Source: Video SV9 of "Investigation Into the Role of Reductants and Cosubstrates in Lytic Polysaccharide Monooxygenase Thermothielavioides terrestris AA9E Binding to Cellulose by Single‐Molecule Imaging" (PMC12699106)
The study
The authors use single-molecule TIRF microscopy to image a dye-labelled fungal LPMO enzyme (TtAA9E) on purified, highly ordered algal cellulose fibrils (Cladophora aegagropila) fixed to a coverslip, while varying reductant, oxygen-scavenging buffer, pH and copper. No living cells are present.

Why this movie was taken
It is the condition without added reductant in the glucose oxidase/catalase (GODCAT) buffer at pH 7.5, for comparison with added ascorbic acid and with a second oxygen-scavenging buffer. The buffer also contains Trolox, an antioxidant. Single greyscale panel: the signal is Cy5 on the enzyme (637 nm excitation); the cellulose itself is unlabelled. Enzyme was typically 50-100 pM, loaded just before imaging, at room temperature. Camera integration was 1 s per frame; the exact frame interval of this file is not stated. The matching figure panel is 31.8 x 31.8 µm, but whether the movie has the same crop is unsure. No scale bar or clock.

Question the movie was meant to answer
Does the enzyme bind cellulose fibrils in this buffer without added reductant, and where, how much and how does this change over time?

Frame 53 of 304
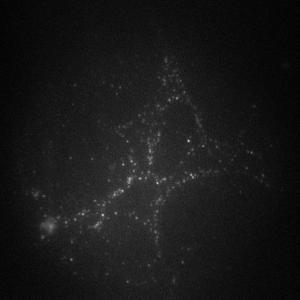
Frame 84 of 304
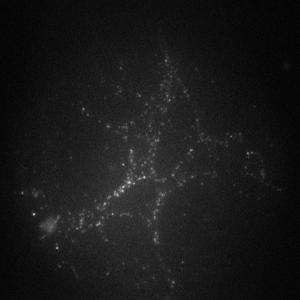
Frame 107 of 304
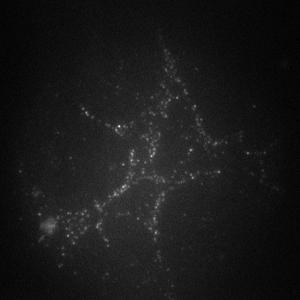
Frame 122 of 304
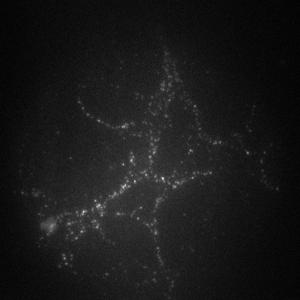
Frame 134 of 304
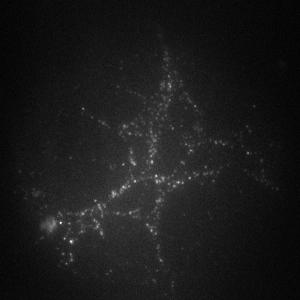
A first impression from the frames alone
Bound enzyme rises by about 80% without added reductant, through more landings and not longer stays. Seen: after a low around frames 31-53, fibril-bound Cy5-TtAA9E climbs to a first peak at 237-251, dips by about a tenth, and is highest at 300-304. Spots off the mesh do not increase. Earlier tracking in the notes found bright arrivals somewhat more frequent in the second half, while mean stay did not lengthen. Known: reduction to Cu(I) tightens cellulose binding in other AA9 work, and that would be expected to lengthen stays. Inference: slow equilibration of picomolar enzyme is the simplest cause. More accessible sites (wetting, loosened bundles, surface oxidation) or slow priming by Trolox are alternatives. pH 5 companion movies also gain signal, including one with copper-stripped enzyme, so copper may not be needed.

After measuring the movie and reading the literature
Cellulose slowly captures more unprimed enzyme
Without added reductant, fluorescent enzyme on cellulose fibrils rises by roughly half to two thirds in one movie, with landings up about 20-30% and stays perhaps slightly longer; whether the cellulose, the enzyme or simply its supply changes could not be settled.

Two limits come first. The glass control cannot tell a change in the cellulose from a rise in enzyme supply, and SV9 is the only movie of this condition.

What is seen is that labelled LPMO on algal cellulose increases without added reductant. With a mask from another movie of the same field, bound signal is flat or slightly falling for about 75 frames, climbs until about frame 240, dips 6% and recovers. The gain is x1.63 from the low to the last five frames and x1.51 between broad windows, short of the claimed 80%. It appears in 32 of 32 tiles. Drift, repeats, saturation, focus and haze do not explain it.

More landings or longer stays? Simple tracking fails on a crowded mesh, so I counted intensity steps and measured temporal turnover. Counted landings rise from 1157 to 1392, up in 17 of 20 tiles, and turnover by about 30% with a wide interval. Stays over 50 frames go from 11.5 to 13.3, with overlapping intervals. Simulated movies exclude stays alone or pool filling alone for these measures, but landings alone over-predict turnover; a mixture is nearest, although no simulation matched the movie fully. So "more landings" holds as the main part, and "not longer stays" is unproven.

On glass, landings go from 123 to 118, while the mesh rises, yet the comparison is 1.18 (0.91-1.53) and vanishes at the strictest threshold; static glass spots rise. Supply therefore remains a full rival. In SV13, the authors' example of slow build-up, glass and mesh landings rise alike, and stays lengthen from 10.7 to 17.1. That differs from the paper's pooled constant stays, though crowding may contribute. SV11, in the same field, is flat. SV1 and SV4 gain signal, but the authors credit SV4 to residual copper enzyme, and longer EDTA treatment nearly abolishes binding. "Copper may not be needed" is not supported.

The paper reports slow build-up in SV1 and SV13 and credits low-affinity Cu(II) enzyme; SV9 is only averaged. Kracher and colleagues found oxidised LPMO took about 40 minutes to equilibrate. This is another instance of known behaviour. The inference that remains is narrow: with stays of 14 and 49 s, constant landing does not predict a flat start followed by minutes of rise, so the landing rate changes, for a reason untested here.

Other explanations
1. Rising enzyme supply near the surface (mixing, wall desorption), about 40%. For: not excluded by glass; static glass spots rise; in SV13 glass landings rise x1.64 (1.36-1.98) with haze 20.3 to 25.8. Against: in SV9 glass arrivals at threshold 4 are 123 to 118 and haze falls.
2. Long-lived 1-2% pool filling, constant landing: about 5% as sole cause, plausible as a contributor. For: persistent pixels 198 to 430, though crowding also raises these. Against: arrivals rise; expected course is fastest at the start.
3. Slow priming by Trolox or changing peroxide, about 8%. For: paper lists Trolox as potential reductant. Against: paper judges it ineffective. Unchanged stays are no argument against priming, because the paper finds similar stays with ascorbate. Untested.
4. Fibril sites opening (wetting, loosening, oxidation), about 5%. For: cellulose signal rises in all 32 tiles. Against: nothing direct; no oxidised sugar without ascorbate. Untested.
5. Focus, gain, drift: about 2%; checks in checks are negative.
Copper not needed: not supported. SV4's gain is credited by the authors to about 5% residual holoenzyme, and overnight EDTA leaves almost no binding even at tenfold enzyme.

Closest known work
Nearest: PMC12699106 (source, opened). Same slow build-up in sister movies SV1 and SV13. Left as new: the SV9 time course and the landing/stay split.
PMC5798298 (Kracher, opened by passages): oxidised NcLPMO9C on swollen cellulose needed about 40 min to equilibrate, reduced enzyme was maximal by 5 min. Same slow binding without reductant; bulk, micromolar, other enzyme and substrate, no landing/stay split.
PMC10824242 (opened by passages): Cel7A landing rate and off-rate constant over 120 min; same type of measurement, different enzyme, opposite result.
PMC6969433 (opened by passages): same lab and fibrils, Cel7A; brief and immobilised populations, touching but not accumulating on glass; no landing-rate drift in the passages read.
PMC5638905 (opened by passages): AFM residence about 1 min for NcLPMO9F; no slow landing rise in the passages read.

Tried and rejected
Plain spot counts saturate near 200 on the mesh and tracks join neighbours; they missed most of the rise. Wider spots on the mesh (0.97 to 1.09 px) suggested defocus, but isolated off-mesh spots do not widen; crowding is the likely cause. Lag-60 covariance x2.4 was not used, because a fixed fibril pattern scales as density squared. A first simulation with fibril haze in its background was replaced. Survival values for frames 250-300 in a check rest on about five usable start frames and were discarded. Off-mesh spots rise on the first mask (threshold 6: 6.5 to 10.1); on the cleaner mask arrivals at thresholds 4 and 6 do not, but static spots do in a check. A check stopped with an error in the last SV11 survival window, after all SV9 and SV13 results.

